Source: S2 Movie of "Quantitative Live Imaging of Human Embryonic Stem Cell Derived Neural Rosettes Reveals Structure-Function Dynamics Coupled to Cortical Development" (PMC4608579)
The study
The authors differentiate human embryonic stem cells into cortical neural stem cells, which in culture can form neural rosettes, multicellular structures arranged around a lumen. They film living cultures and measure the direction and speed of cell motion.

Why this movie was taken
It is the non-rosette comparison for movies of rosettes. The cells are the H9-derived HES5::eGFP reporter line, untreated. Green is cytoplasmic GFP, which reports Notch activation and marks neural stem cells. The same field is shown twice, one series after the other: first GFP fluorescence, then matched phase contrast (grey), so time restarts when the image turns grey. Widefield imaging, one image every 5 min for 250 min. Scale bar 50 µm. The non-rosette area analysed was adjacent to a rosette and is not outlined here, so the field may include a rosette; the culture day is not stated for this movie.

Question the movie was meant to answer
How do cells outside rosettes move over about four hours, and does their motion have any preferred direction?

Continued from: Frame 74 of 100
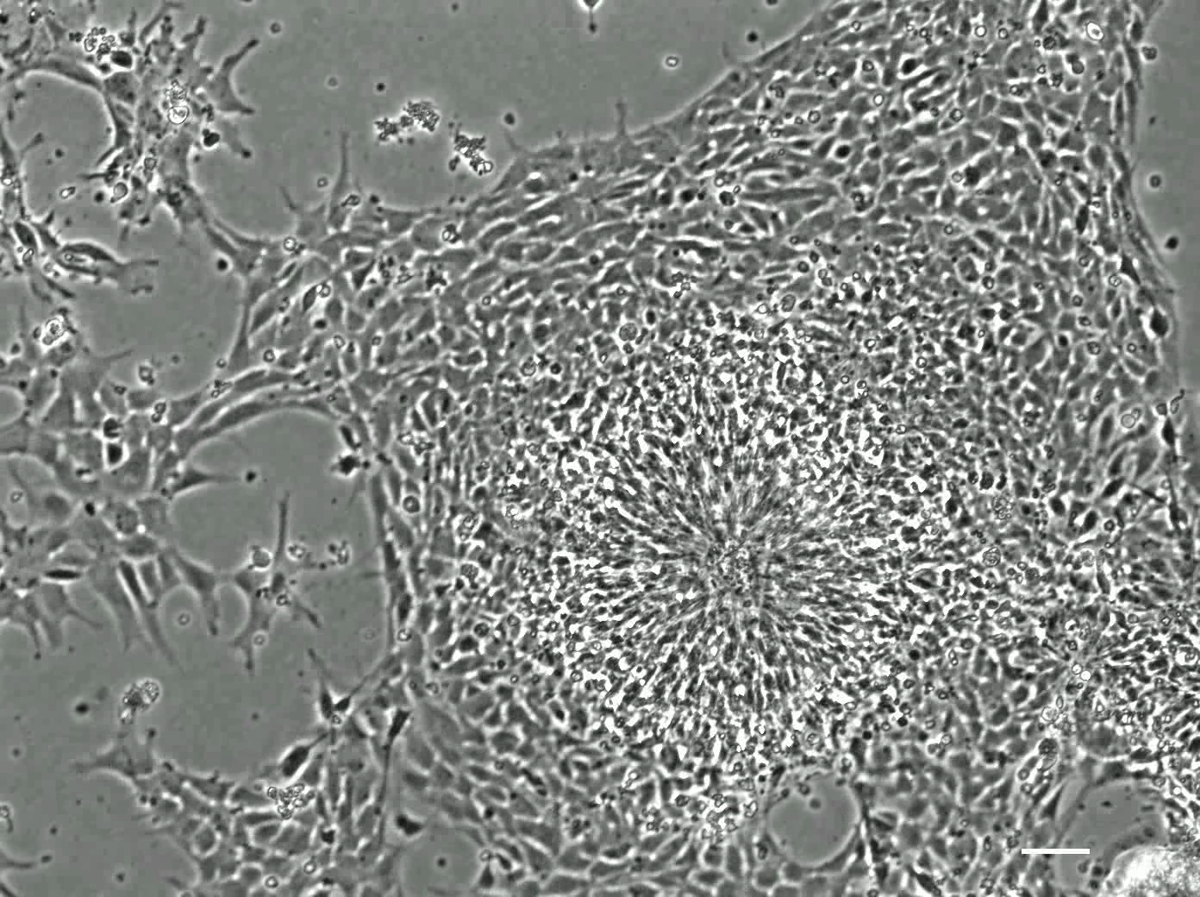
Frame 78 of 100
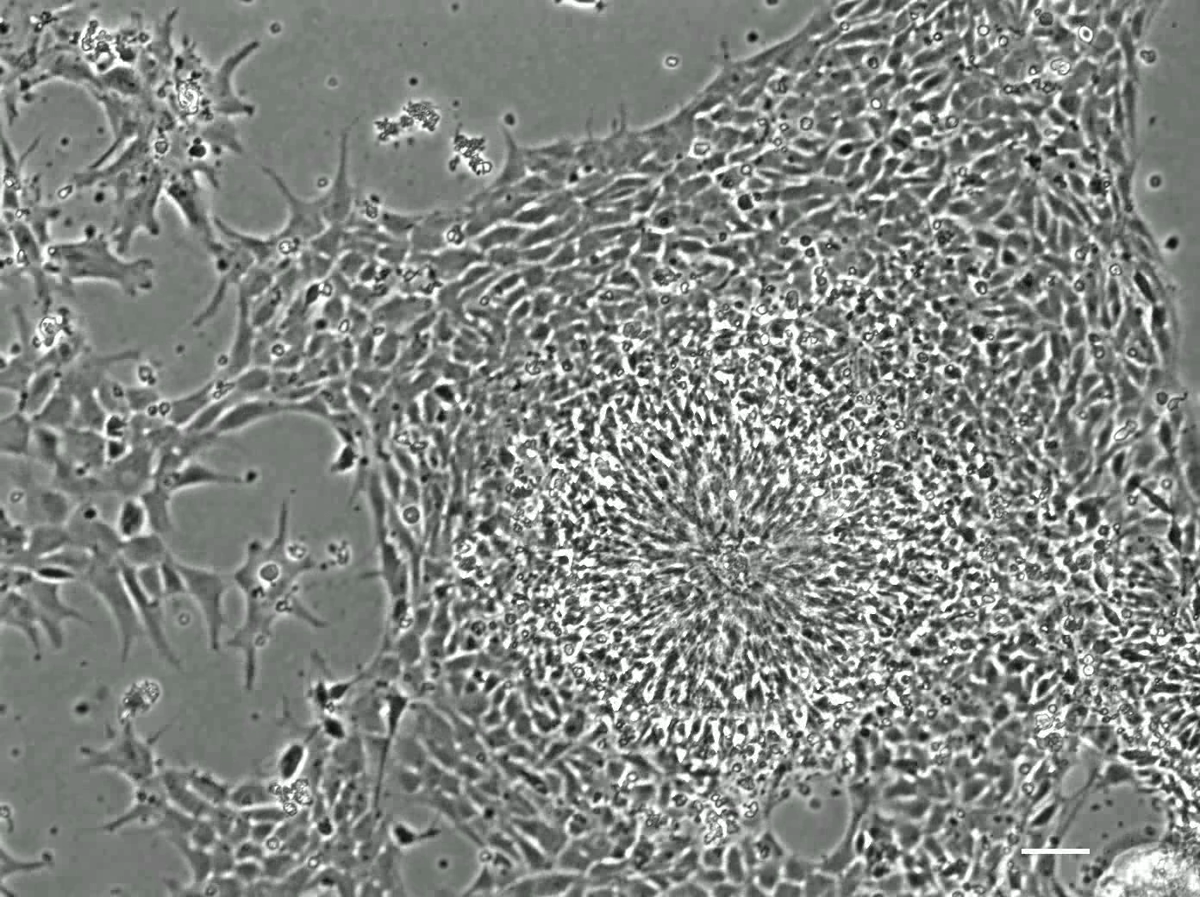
Border cells keep switching shape, with little migration. In the neighbouring island, the cell that had narrowed into spindle-shaped processes spreads again into a broad body with spiky ends within 20 min, so narrowing was a reversible phase, probably a changing balance of contraction and actin-driven spreading. At the sheet's tip, one cell lengthens its process into the upper gap while another sends a new one downward beside the bridge, which still seems to hold. Along the upper edge one cell follows its spike outward, filling the corner behind it and carrying the border forward locally by roughly 10–15 µm, while neighbouring spikes rise and shorten without advance.

The sheet-side daughter of the divided bridge cell spreads into a broad triangle facing its sister on the isolated group, and only a narrow seam separates them. The group takes a more star-like form while its body stays almost in place, which supports strong anchorage of its own. In the sheet nearby, a flat cell draws up into a dark, rounded body with a bright rim within about 10 min, probably entering mitosis.

The main rosette keeps its centre, with a compact bright body persisting about 50 µm away for 15 min, possibly a rounded cell, though division is not visible. The flank patch again shows fine converging processes, making its earlier fading more likely a focus effect.

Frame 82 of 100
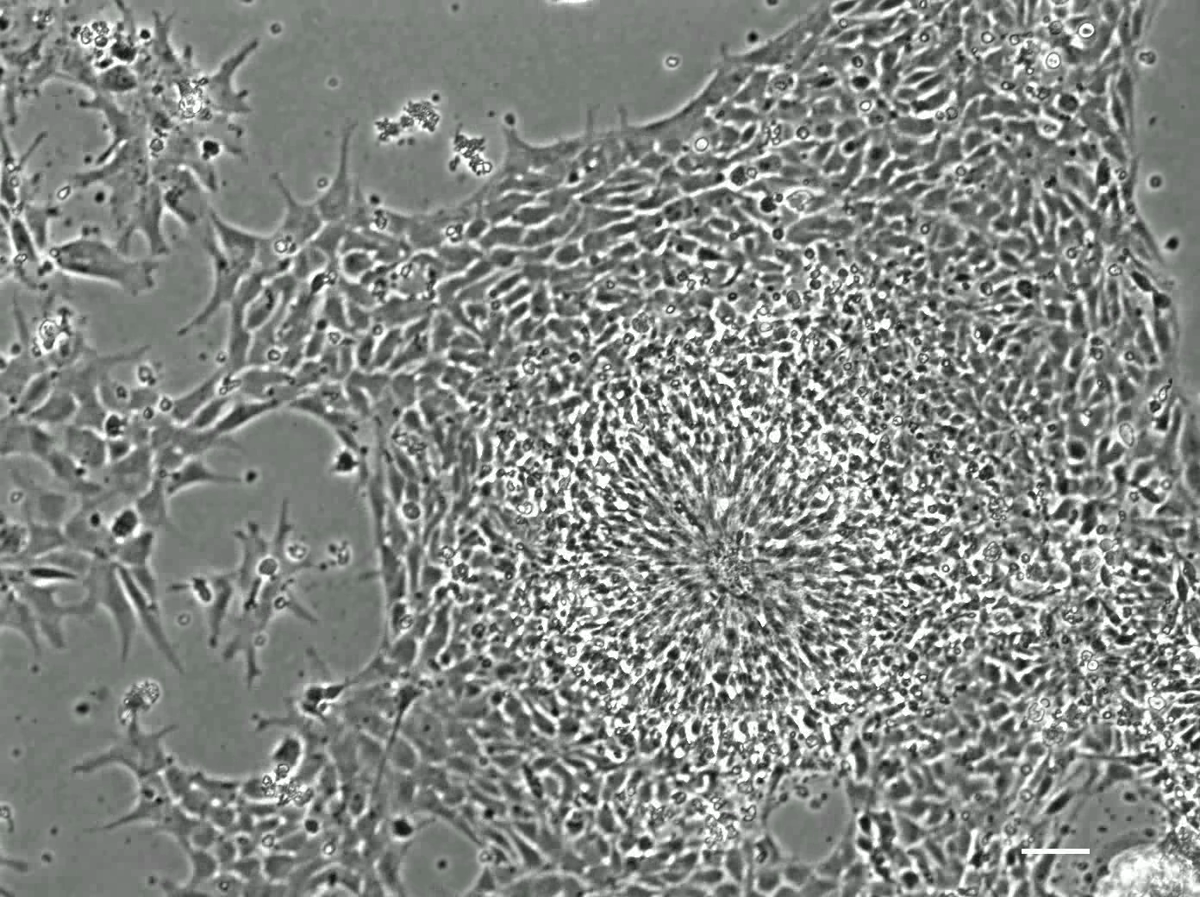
Two cells give up the sheet almost together. The broad daughter of the divided bridge cell releases its sheet side, narrows into a spindle and settles close against the isolated group, beside its sister. Its neighbour contracts into a compact, dark, bright-rimmed body while still attached, then snaps free with a thin tail trailing toward the sheet. Both still reached the sheet until the last 5 min, so release was fast, as expected when contraction pulls anchored tails loose. The group itself barely shifts, so the cells that moved had the weaker hold.

In the sheet behind them the cell that had rounded up stays round and dark for the whole interval, consistent with mitosis not yet completed.

At the sheet's tip, a cell spreads into a broad triangle and lengthens its downward process, while contact with the neighbouring island narrows to a fine point, if it still holds. A nearby upward process shortens.

The rosette keeps its centre. A bright body still lies about 50 µm away; if it is the same one, it has lasted some 35 min without visible division, compatible with prolonged rounding or a simple gap between cells.

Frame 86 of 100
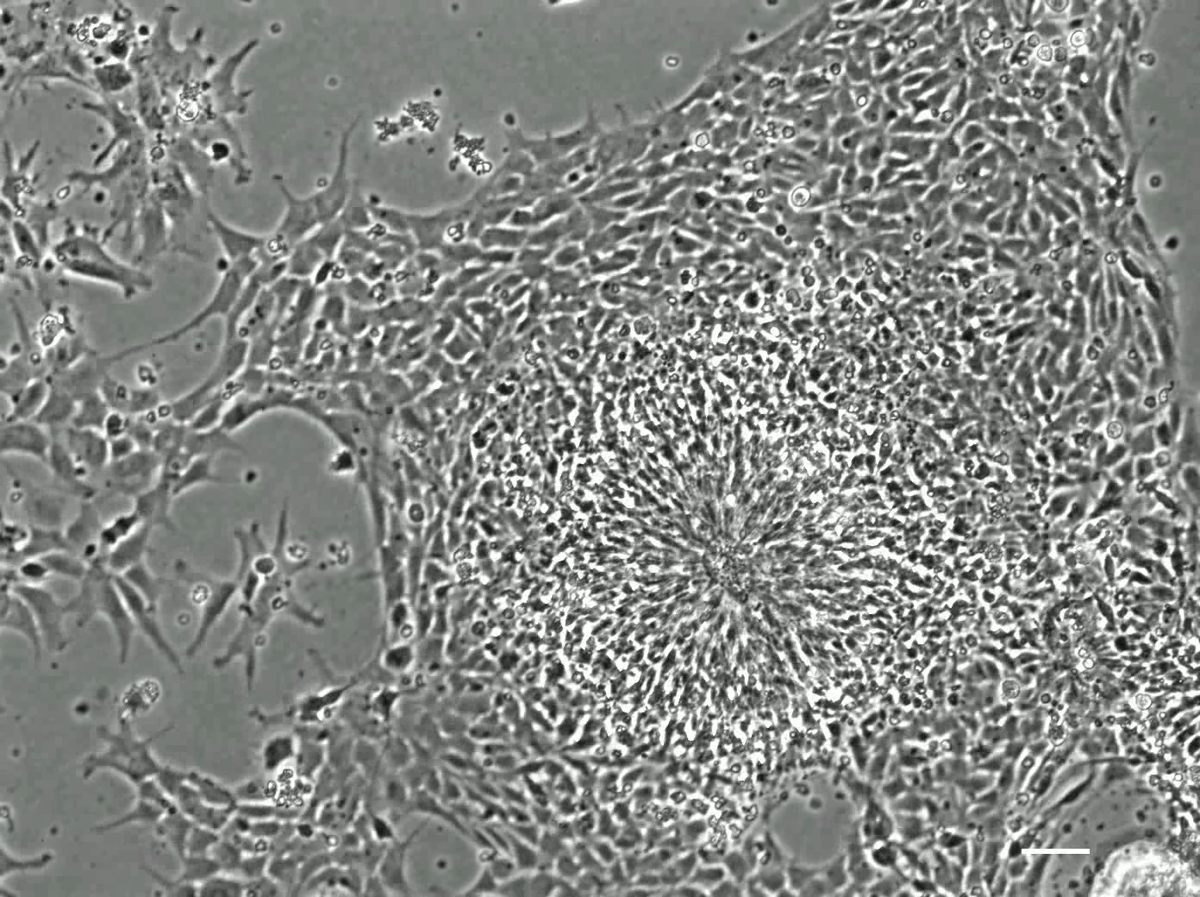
The two cells that left the sheet now go different ways. The daughter of the bridge cell re-spreads into a long spindle with one end against the isolated group. Its companion rounds within 5 min into a blebbing ball that turns refractile and does not re-spread, probably a dying cell, though simple rounding after detachment is possible. The group itself stays put. In the sheet behind them the long-rounded cell elongates, and a constriction appears around its middle, so it is starting to divide.

A new link is being made at the sheet's tip. The cell that spread into a triangle draws its body into a spindle and carries its downward process across the upper gap, apparently reaching the cells on the far side within about 10 min and staying there. Part of that length is probably a process from the far side, which already pointed toward the tip, so two protrusions meeting may explain the speed better than one growing alone. Its straightness suggests tension.

In the neighbouring island, the broad cell narrows again, so its shape is still cycling. The main rosette's centre holds. Cells converging on the smaller focus beside it look clearer, supporting a second rosette, although focus may contribute.

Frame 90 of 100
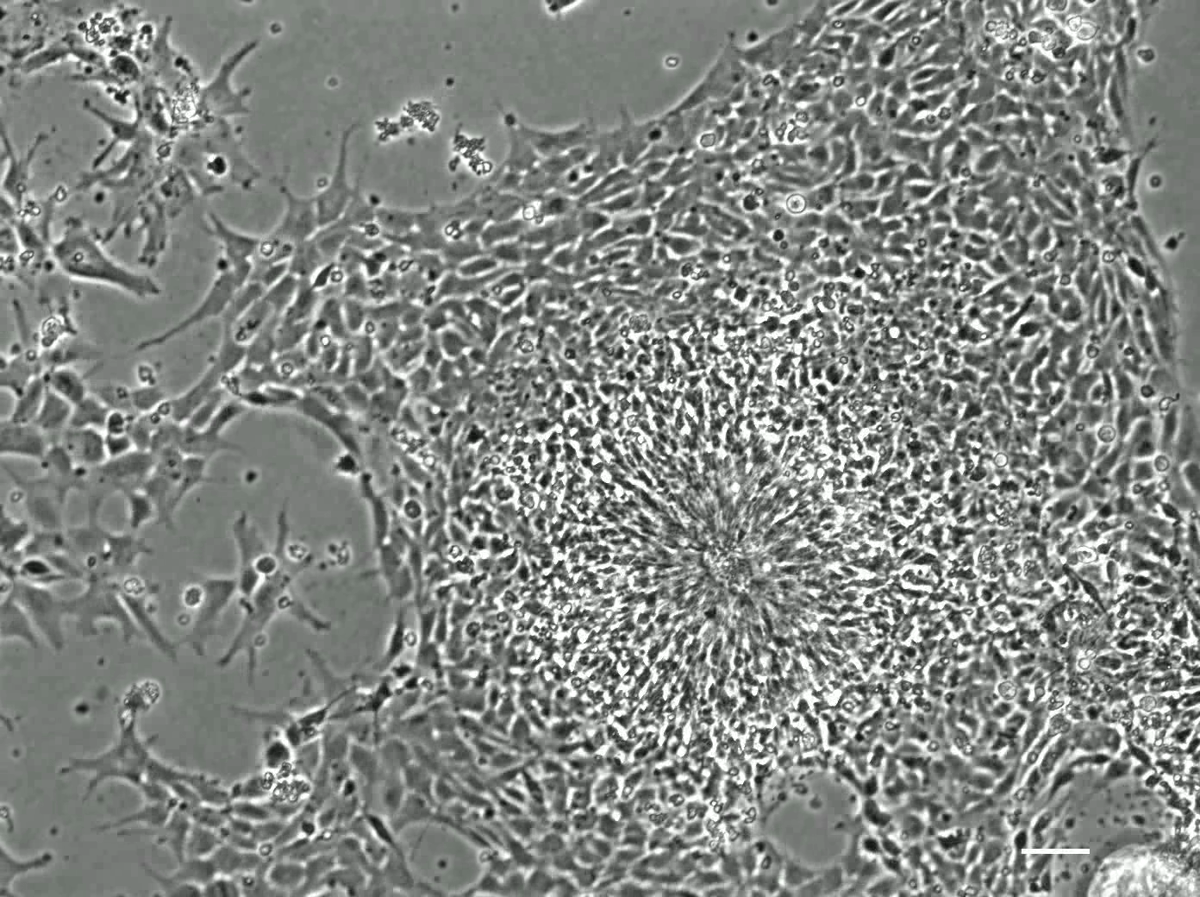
Two more cells divide outside the rosette. The long-rounded sheet cell cleaves within 5 min into two dark bodies that separate, and one flattens within about 15 min. On the large gap's rosette-facing border a rounded cell splits into two just as the interval ends, and its neighbours contract around it, so the smooth line of that edge breaks up. Near the isolated group another sheet cell shrinks into a refractile, blebbing body, again suggesting death, while the earlier ball stays round. The daughter that left the sheet broadens beside the group into an angular form, without carrying the group away.

The new bridge at the sheet's tip has let go. The spindle cell keeps its orientation and most of its length, but its process now ends in a free, pointed tip short of the cells opposite, so that contact was too weak to last. Contraction probably pulled the end loose, although the far process may have retreated first.

At the upper border, cells draw the edge into concave arcs between pointed ends, which suggests tension between adhesion sites.

The rosette's centre holds while the cell bodies around it change too densely to follow. Outside, contacts still turn over without obvious common drift.

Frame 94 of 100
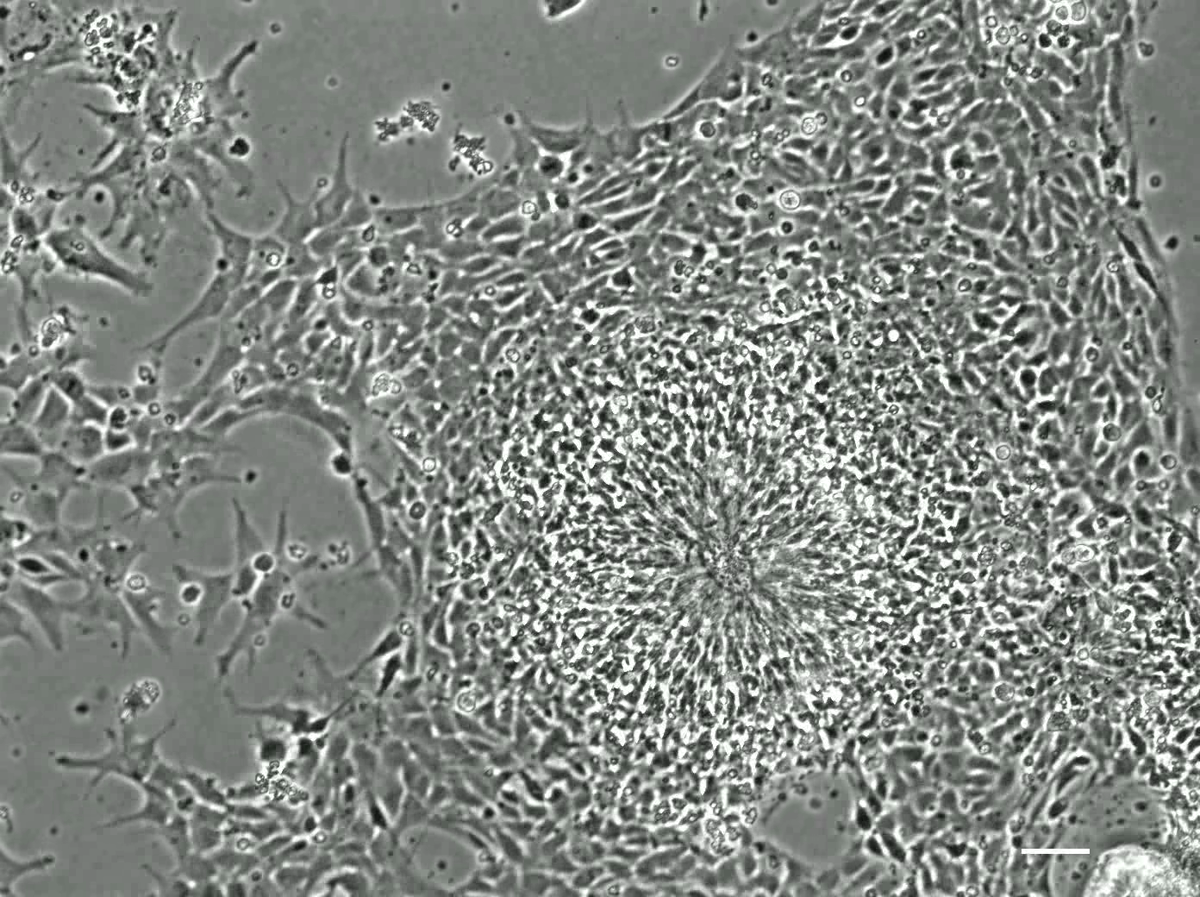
Death and division occur side by side in the sheet. Between the main rosette and the arched end of the large gap a cell is probably dying: nothing stood out at first, within about 5–10 min a compact, refractile body appears, and over the next 10 min it breaks into a cluster of small, rounded bodies that stays in place. That sequence resembles apoptotic blebbing, driven in other cells by caspase-activated actomyosin contraction. Settling debris is less likely but not excluded, and the surrounding sheet shows no obvious gap. Just inside the upper border another cell becomes two rounded daughters within 5 min, beside a rounded cell already carrying a dark metaphase-like plate.

At the lower corner of the large gap, a drawn-out chain of dark cells separates as two members pull into compact, pointed bodies along the rosette-facing margin; the daughters of the cell that had just divided there spread again just inside it. Along the gap's arch, the thin border strand broadens into a flatter cell, while a cell opposite extends a long process into the gap. The isolated group lengthens one arm without travelling.

The tip cell remains unlinked to the cells opposite, and the rosette's centre holds. Outside, I still see no shared direction.

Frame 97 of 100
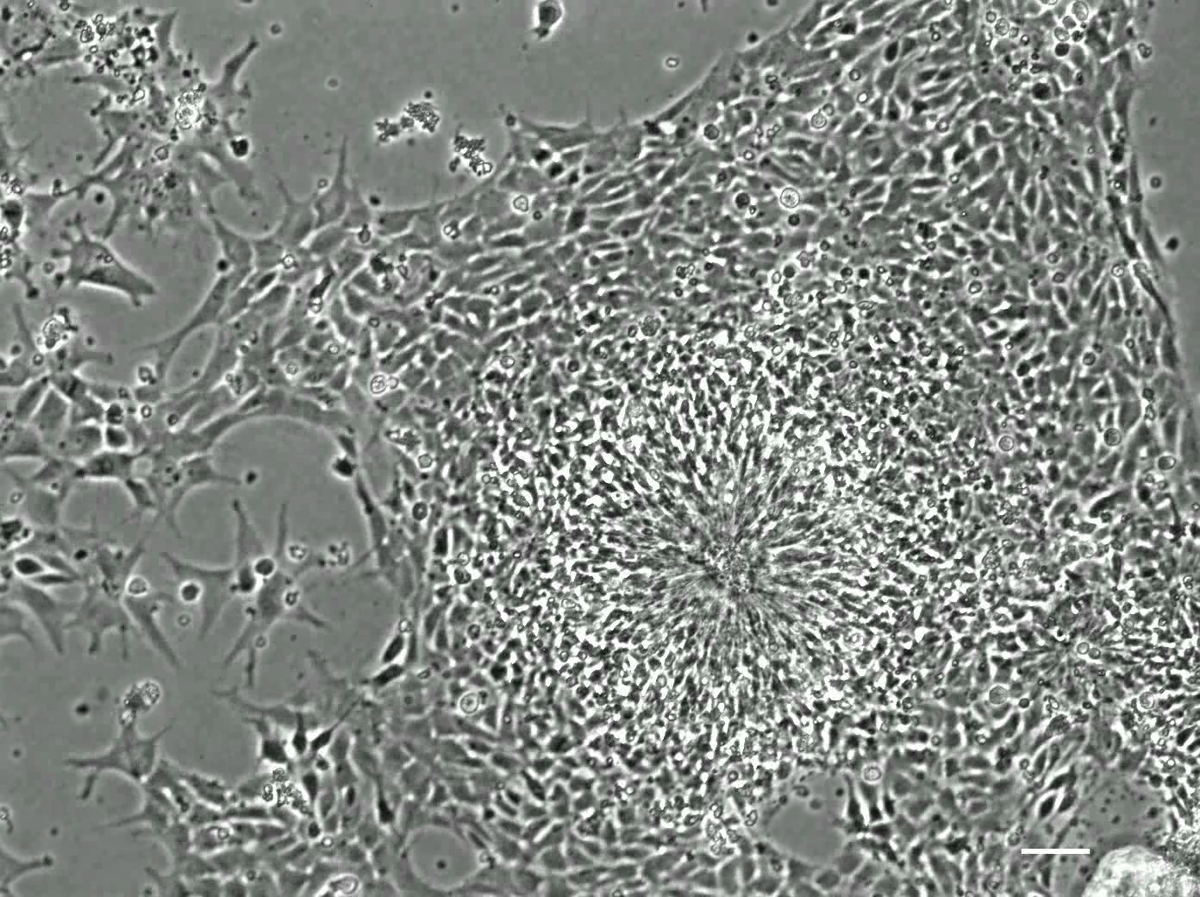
Two cells just inside the upper border complete division within 15 min. One holds a dark chromosome plate that turns within the rounded cell before separating into two compact daughters; a neighbour splits 5 min earlier. Their axes differ, so these divisions add cells without imposing a direction on the sheet.

Border cells meanwhile still swing between contraction and spreading. In the neighbouring island, the spindle-shaped cell re-spreads within about 10 min into a broad body with pointed projections, while its blunt end stays in place, so this is another reversible shape cycle and not migration. At the large gap's lower corner, cells pull into a fan of dark, pointed bodies, and the two beside the rosette-facing margin now lie closely in line with that edge. The isolated group's smaller partner extends an arm away from it, again without moving the group.

A compact cell moves further into the open space above the sheet by roughly 10 µm in 15 min, either crawling or loosely attached.

The suspected dying cell remains a cluster of small bodies, with no daughters re-spreading. That favours death, though the time is short.

Cells again converge clearly on the smaller focus beside the main rosette, supporting a second rosette, though focus may help. The main centre holds, and I see no common drift outside.

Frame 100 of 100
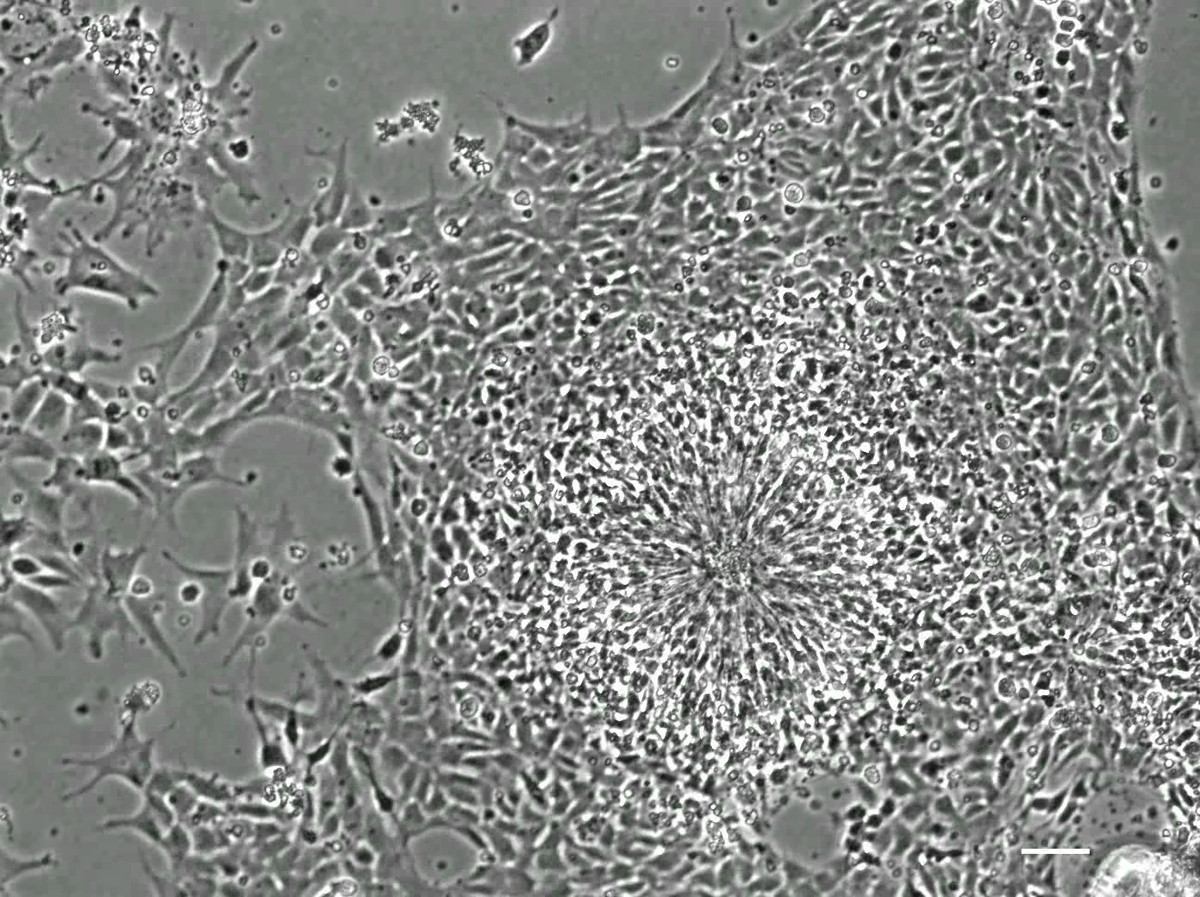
The free cell above the sheet is now probably crawling. Within 5 min it stretches from a compact form into a spindle, and over 15 min its body moves about 25 µm obliquely toward the sheet while a pointed tail trails behind. That polarity favours migration over loose drift, although detachment is not excluded. Sheet-edge cells remain anchored and probe instead: a long spike rises from the upper border within about 10 min, again without advance. Just inside that border the newly divided cells flatten back into the sheet within about 10 min.

Contraction continues too. Beside the small round gap below the main rosette, upright spindle cells shorten into compact, dark bodies. At the large gap's lower corner, one recently aligned cell stretches outward, so that alignment was brief. The suspected dying cell's cluster has dwindled to one or two round bodies, through dispersal or perhaps uptake by neighbours.

The main rosette ends with its centre and radial order intact. Outside, over the whole phase series, the upper and right-hand sheet drift by only about 1 µm per hour while local motion is several times faster and points in all directions. The strip below the large gap and rosette is the exception, sliding about 3–7 µm per hour toward the large gap's side. I see no direction shared across the field.

